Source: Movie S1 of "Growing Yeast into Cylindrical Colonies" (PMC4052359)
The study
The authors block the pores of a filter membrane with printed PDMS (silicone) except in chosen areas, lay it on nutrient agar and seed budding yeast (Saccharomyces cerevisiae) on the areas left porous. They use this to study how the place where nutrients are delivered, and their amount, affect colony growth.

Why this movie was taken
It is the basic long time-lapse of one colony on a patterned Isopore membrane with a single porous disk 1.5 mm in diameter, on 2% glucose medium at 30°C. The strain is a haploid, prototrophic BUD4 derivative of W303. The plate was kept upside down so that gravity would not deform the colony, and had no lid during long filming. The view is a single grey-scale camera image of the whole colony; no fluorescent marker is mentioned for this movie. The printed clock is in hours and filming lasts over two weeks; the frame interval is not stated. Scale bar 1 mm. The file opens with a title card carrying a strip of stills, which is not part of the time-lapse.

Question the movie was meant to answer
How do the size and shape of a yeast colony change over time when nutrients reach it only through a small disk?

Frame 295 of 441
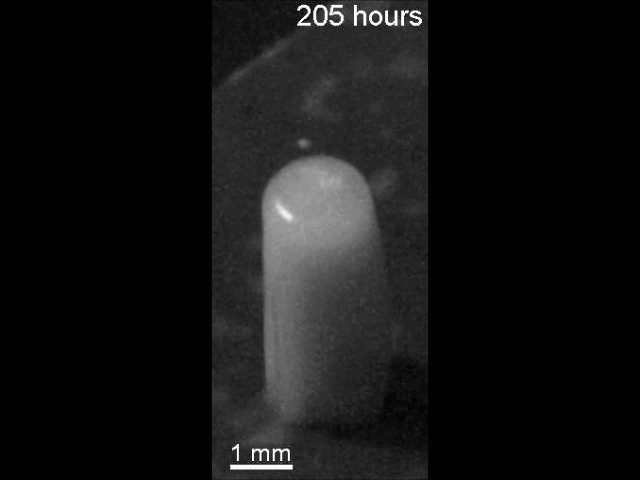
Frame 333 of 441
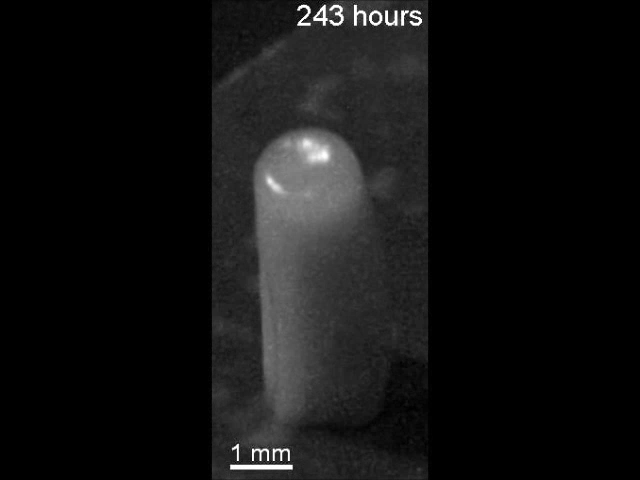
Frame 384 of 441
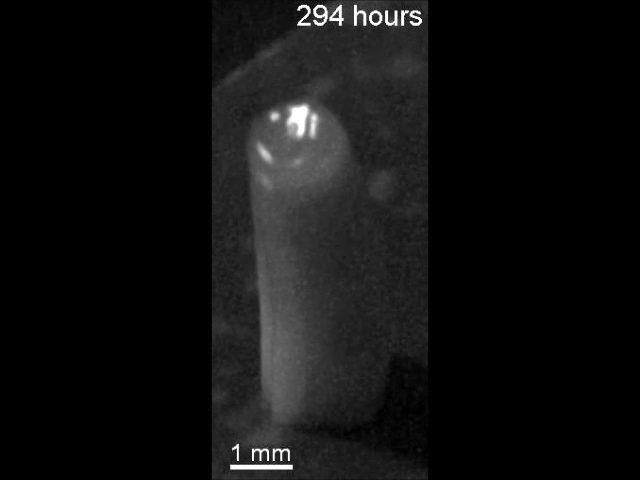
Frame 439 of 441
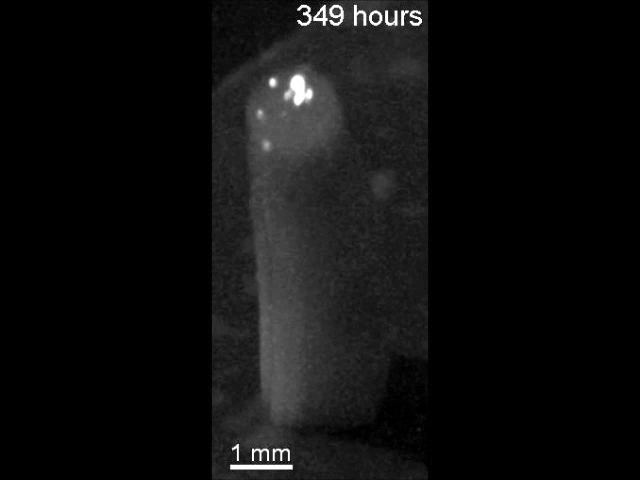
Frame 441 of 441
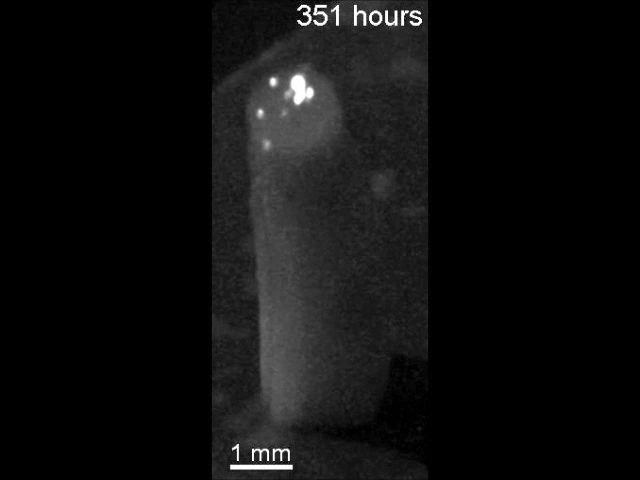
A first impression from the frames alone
Oldest end switches from matt to mirror-like at about 200 hours, starting from one local patch. Seen: until about 190 hours the cap gives one steady lamp glint on a matt surface. A faint glossy patch then appears (frames 290-295). It breaks into several glints by frames 327-333, is mirror-like by frames 353-384, and ends as compact spots. The lamp's original glint persists throughout, so the new glints reflect a smoother surface and not simply new lighting. Inference: a liquid film may form as old cells lyse, secrete material or release water, or a skin may form by drying. The late onset, local start and position at the end farthest from food suggest a change in ageing, starved cells. The background does not predict it.

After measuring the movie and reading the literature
Yeast tower's tip turns shiny, probably by drying
In one filmed yeast colony, kept without a lid, the top gains many sharp reflections from about day nine while it narrows and darkens, probably because it is drying out, as the authors say happens in such films.

What cannot be tested comes first: there is one colony, one lamp setting and no second movie, and nothing here measures water or cell death. The cause of the gloss is therefore inferred.

A yeast column fed only at its base carries its presumed oldest cells at the top, farthest from food and water. The first reader saw that end turn from matt to mirror-like at about 200 hours and suspected ageing cells.

In this one colony the new reflections are real. A patch off-centre near the apex is visible by frames 290-295. Its contrast leaves its earlier range (18.7 ± 2.1, maximum 23.1) at about frame 300, or 210 hours, and reaches 81 at frame 330. It then sharpens into bars and spots. The scene does not jump and it dims slightly, so exposure is not the cause.

The word matt is wrong, though: a lamp glint is there from frame 105. It is clipped until about frame 288 and wanders later, so it does not prove that gloss rose.

Other changes run with the reflections. The tip's width holds near 113 pixels while it rises 116 pixels, then falls to 94 over the next 81 pixels of rise. Perspective alone would not wait. After frame 300 the cap loses brightness (0.69 to 0.42 of its frame-150 value) while the lower stalk hardly changes (0.59 to 0.53). Evidence against is also plain. Before frame 250 the stalk dims more than the cap, so early dimming says nothing about the tip. Most narrowing follows the first glints, and the slowing of the rise precedes them.

A tip that loses water, shrinks and forms a smooth skin fits best, at about 70%. The source paper says much the same: Fig. 2A shows this colony with its glints, and its legend states that the top eventually dries out without a lid, but not in colonies imaged occasionally. It does not mention gloss. One-week columns in Fig. 3D show at most one soft highlight, but are younger and lit differently.

Two rivals remain. Old cells may leak a film, since the supplement reports stressed and probably dead cells at the top. A nearby lamp may come into reach as the tip rises and leans; without an inert control this stays open.

Searches found no paper on gloss in drying yeast colonies. The event is pictured and its likely cause is stated in the source. It is best treated as a side effect of the uncovered plate. Only the timing and sizes are added here, from one colony.

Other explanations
1. Liquid film or gel from leaky or lysed old cells: about 13% as main cause. For: a film would sharpen reflections and darken the cap; stressed and probably dead cells are reported at the top (Fig. S6). Against: no drop, run or bulge seen, and it does not by itself explain narrowing. May coexist with drying.
2. Lamp geometry (near or previously hidden lamp, or changing curvature): about 15% as main cause. For: the cap moves over 200 px, leans and narrows; the lamp glint gives no independent proof of increased gloss; no inert control. Against: a smooth dome should reflect distant lamps at any height; the old glint keeps its place, 49-60 px below the apex; cap diffuse light falls as glints grow.
3. Exposure rise or camera jump: under 2%; the scene dims and does not move.
4. Perspective for the narrowing: unlikely; width was flat before frame 290. Biased edges in shade remain possible, but two thresholds agree and the contour looks narrower by eye.

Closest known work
Nearest, opened: PMC4052359 (source). Same colony, same glints pictured, drying of the top stated. Left as new: only the timing of glint onset and the numbers for narrowing and late cap dimming, in 1 colony. PMC8398550 (passages opened): columnar colonies of a polysaccharide-rich Antarctic yeast on frozen medium; different species and cause. PMC3533236 (passages opened): ageing S. cerevisiae colonies gain warts; different surface change. PMC3736409, PMC5821948, PMC7312624: search listings only, not opened; colony cell layers and ageing. Searches on drying, exudate and glossy colonies gave no direct match; Engelberg's stalks were not found.

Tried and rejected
Exposure rise: rejected, scene dims. Camera jump or splice: rejected, shift 1 px or less through frame 300 and smooth kymograph. Background speck seen as a glint: rejected, separate from the patch. Perspective narrowing: rejected as sufficient. Early darkening as a sign of tip drying: dropped, stalk dims more. Lamp glint strength as a gloss test: dropped, clipping and drift. Slower rise as a sign of drying: kept only as weak, since it begins before the glints.

